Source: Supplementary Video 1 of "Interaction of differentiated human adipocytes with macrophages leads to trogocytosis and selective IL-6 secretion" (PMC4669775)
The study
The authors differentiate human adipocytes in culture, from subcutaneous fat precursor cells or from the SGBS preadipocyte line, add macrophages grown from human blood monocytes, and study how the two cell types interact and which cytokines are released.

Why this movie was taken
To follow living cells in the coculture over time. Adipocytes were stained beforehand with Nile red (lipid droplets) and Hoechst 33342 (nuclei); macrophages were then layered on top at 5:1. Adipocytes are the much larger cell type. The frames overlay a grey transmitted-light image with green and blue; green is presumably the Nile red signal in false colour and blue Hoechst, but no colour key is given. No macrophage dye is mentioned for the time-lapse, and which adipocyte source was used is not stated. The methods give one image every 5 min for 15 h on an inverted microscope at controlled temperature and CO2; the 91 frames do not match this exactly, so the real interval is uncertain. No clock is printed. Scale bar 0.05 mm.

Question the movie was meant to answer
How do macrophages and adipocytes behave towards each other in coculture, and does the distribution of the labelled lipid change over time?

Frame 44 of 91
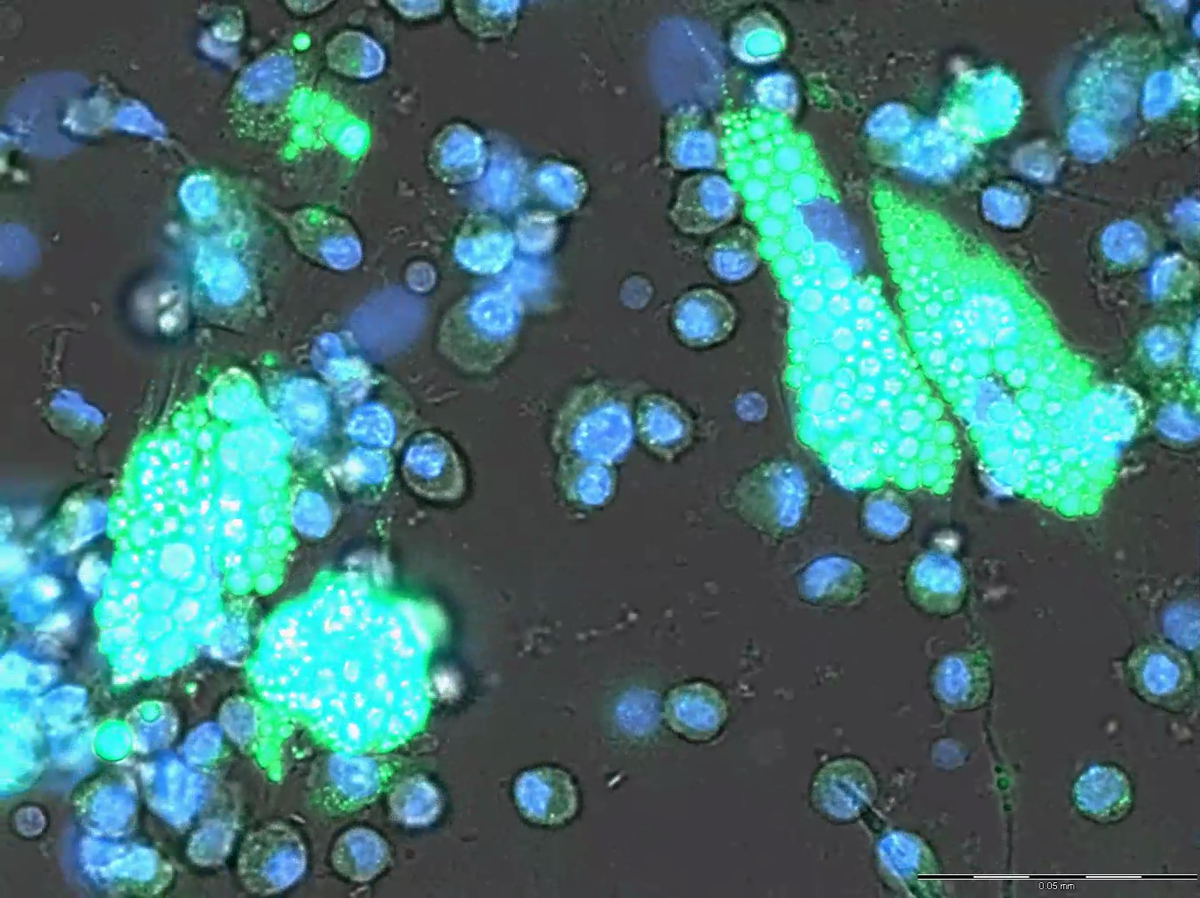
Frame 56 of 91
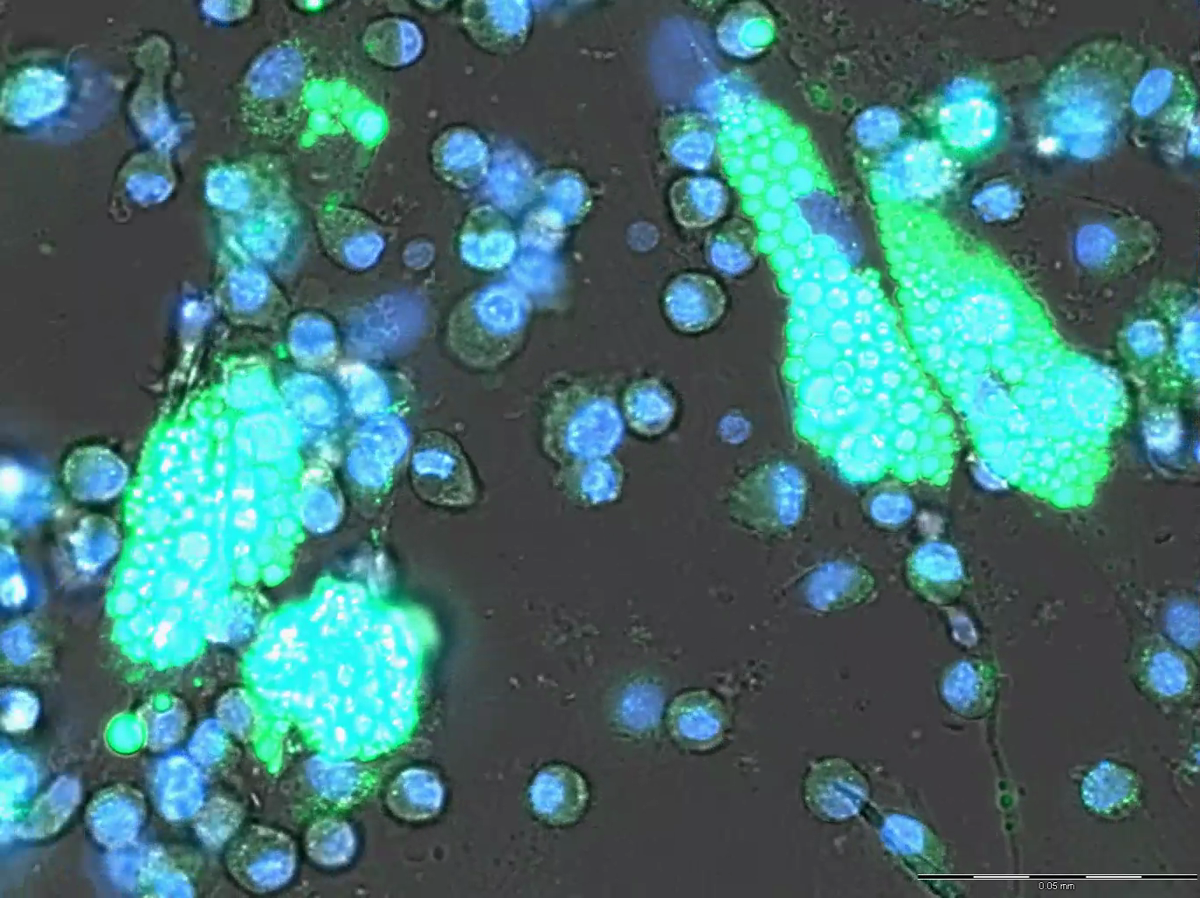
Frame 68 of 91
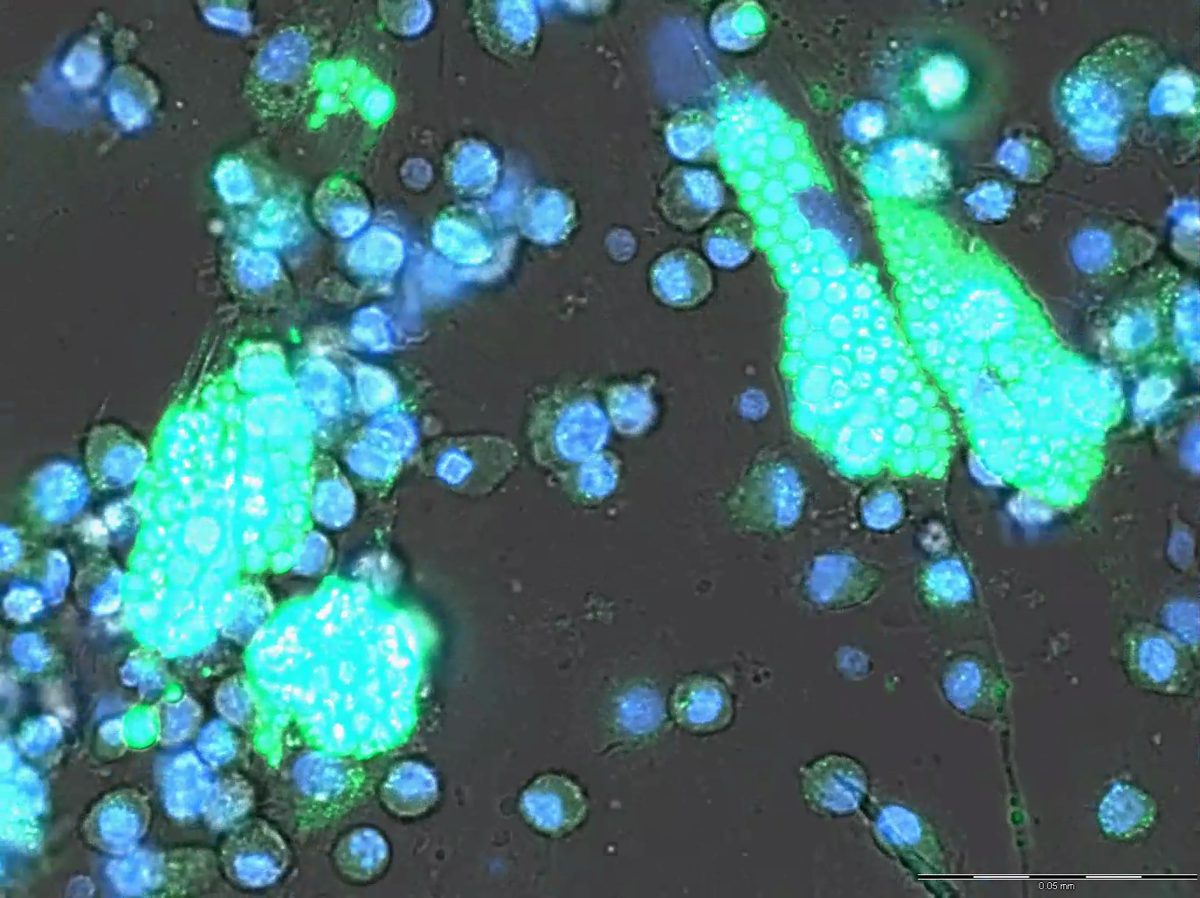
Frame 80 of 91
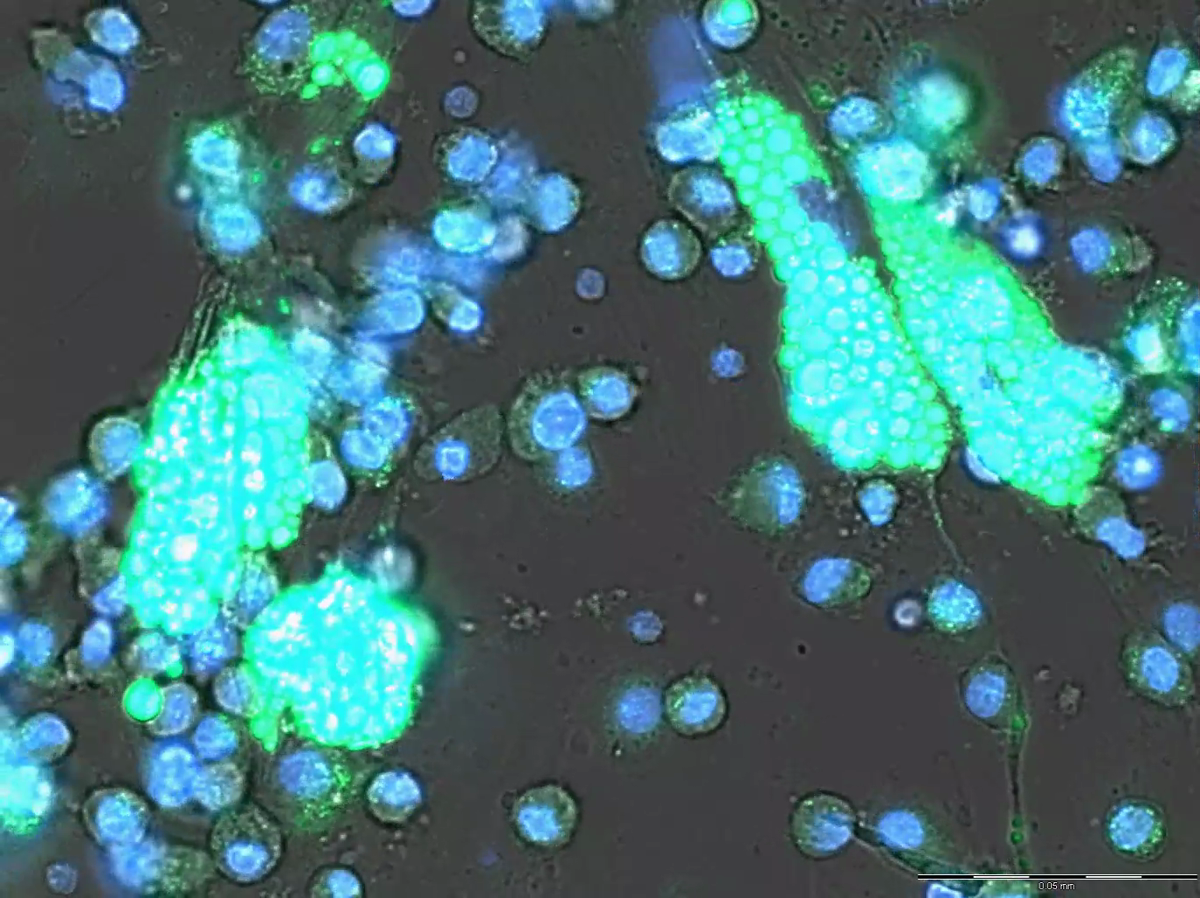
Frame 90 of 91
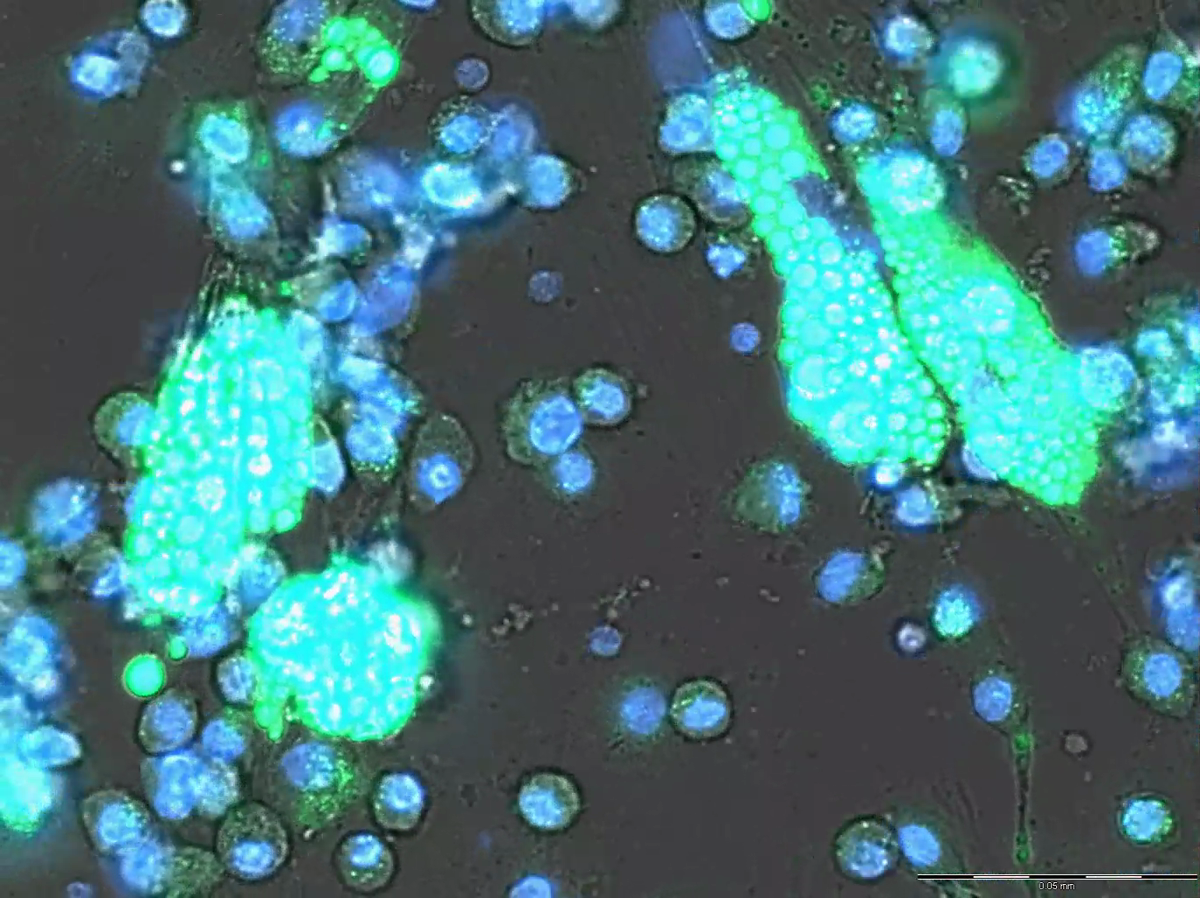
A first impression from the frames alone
The nucleus of one spread macrophage-like cell condenses to a bar, then to a hollow square or ring. Seen: a rounded, refractile cell near the lowest adipocyte's upper edge (about frames 24-34) settles and spreads into a teardrop by frames 39-44. Its Hoechst signal is a compact oval at 44-46, a sharp bar at about 54-62, a hollow square at about 64-84 and a ring-like body at 87-90. Neighbouring nuclei stay round and filled. The cell stays spread and shows no blebbing or division. Known: a metaphase plate seen edge-on looks like a bar and face-on like a ring, and early apoptotic chromatin can form a peripheral ring. Human monocyte-derived macrophages rarely divide, and mitotic cells usually round up. Inference: this may be a stalled mitosis whose plate rotates, ring-type chromatin condensation from Hoechst or light damage, or a nucleus deformed around an inclusion. The notes do not mention it.

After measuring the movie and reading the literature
A cell, perhaps dying, gets a square nucleus
One small cell beside fat cells suddenly turns pale and flat and its nucleus becomes a square-edged body that shrinks; this looks more like a cell bursting and dying than like cell division, but no test for death was made.

No test here can prove death. There was no dead-cell dye, no macrophage marker and no unlit or macrophage-only control. The one condensation test that could be run, Hoechst brightness, showed no unusual rise in the main cell (ratio 1.04), although its blue signal is clipped.

What is seen is one cell. It settles near the adipocytes as a teardrop, with a bar-shaped nucleus at frames 52-62 and a clear round space pressed against the nucleus. Between 62 and 64 the space and the dark cell border go, and the nucleus becomes a box, then a square. The local contrast falls from 20.8 to 14.6 and stays low. The bright nuclear outline shrinks from about 12 to 7 pixels in radius by the end. Sharpness is steady and no repeated frame falls at the change.

The first reader's 'hollow' nucleus is not supported. The bright line is mainly transmitted light, and blue inside it is near saturation. The clear space explains the bar better than a metaphase plate does, and the cell never divides.

How unusual is it? The contrast loss is third strongest of 24 tracked cells, so by itself it is not specific. The two stronger cases kept ordinary nuclei. What singles this cell out is the square nuclear outline, in 1 of 24.

In Video 2, 3 of 7 followed cells clearly leave pale ghosts with a compact, brighter nucleus; a fourth is incomplete and three are not established. Peak blue rose 104 to 143, 95 to 150 and 100 to 129. Contrast fell only modestly, and none became square. The resemblance is therefore by eye, and partial.

I judge lytic death of a macrophage-like cell most likely, at about 55%. A living cell that flattens suddenly is the main rival, at about 30%, because the cell goes on changing shape. Apoptosis and stalled mitosis have little support.

The passages of the paper that I read, and Figures 1, 3 and 5, do not report this. Macrophage necrosis beside adipocytes is known from a mouse coculture (PMC8027326). What is left as new is a single-cell time-lapse, with a transient square nucleus, beside human adipocytes. The cause is untested: Hoechst, repeated light, lipid load or chance would all fit. The interest is modest.

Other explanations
1. Living cell that flattens suddenly while its nucleus loses a vacuole imprint: about 30%. For: continued shape change, no blue rise, another cell in the field flattens with an ordinary nucleus. Against: sharp nuclear outline that goes on shrinking, ghost cells in Video 2.
2. Apoptosis with ring-type chromatin: about 7%. For: compact nucleus. Against: ring is transmitted light, no blebs or fragments through frame 91.
3. Stalled mitosis with rotating plate: about 3%. Against: bar fits a neighbouring clear space, cell not rounded, shrinkage continues, no division.
4. Display artefact for the whole event: about 5%. Clipping and defocus explain the apparent hollow and late blue halo, but not the local abrupt step; no splice or global focus change. Overlap of two nuclei was not seen.

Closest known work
NEAREST: PMC8027326 (opened in passages): RAW 264.7 macrophages cultured with apoptotic adipocytes; about 36% necrotic at 96 h by PI, with pRIPK3 and pMLKL. Same: necrotic macrophages beside adipocytes. Differs: mouse line, dead adipocytes, endpoints, dead-cell dye. Left as new: only a time-lapse of a possible single-cell event beside human adipocytes, with a transient square nucleus.
PMC7230060 (opened): DHA makes BV-2 microglia swell, balloon and collapse. Same general lytic shape; different cell and trigger.
PMC6815039 (opened): Hoechst/PI time-lapse of infected THP-1 cells dying; similar assay, different trigger, with PI.
PMC11468280 (opened): Hoechst at 57 nM inhibits proliferation and light toxicity is discussed; relevant to cause, not to this shape.
PMC4878183 (opened): macrophage exophagy of dead adipocytes; no macrophage lysis in the passages read.

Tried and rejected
Hollow Hoechst ring (channel split and profiles); rotating plate and two overlapping nuclei (frame series); splice or focus jump. Integrated blue as a condensation measure: clipped, and no rise. Contrast loss as a specific mark of death: rejected, since two of 24 other tracks fell as far without this nucleus. Video 2 box B in checks missed its cell and is discarded; its high correlations are background. Candidates D and E had blue rises (93 to 145, 58 to 118) but no clear own ghost; E comes into focus; F had no clear change. G is a late check of cell C, not another cell.

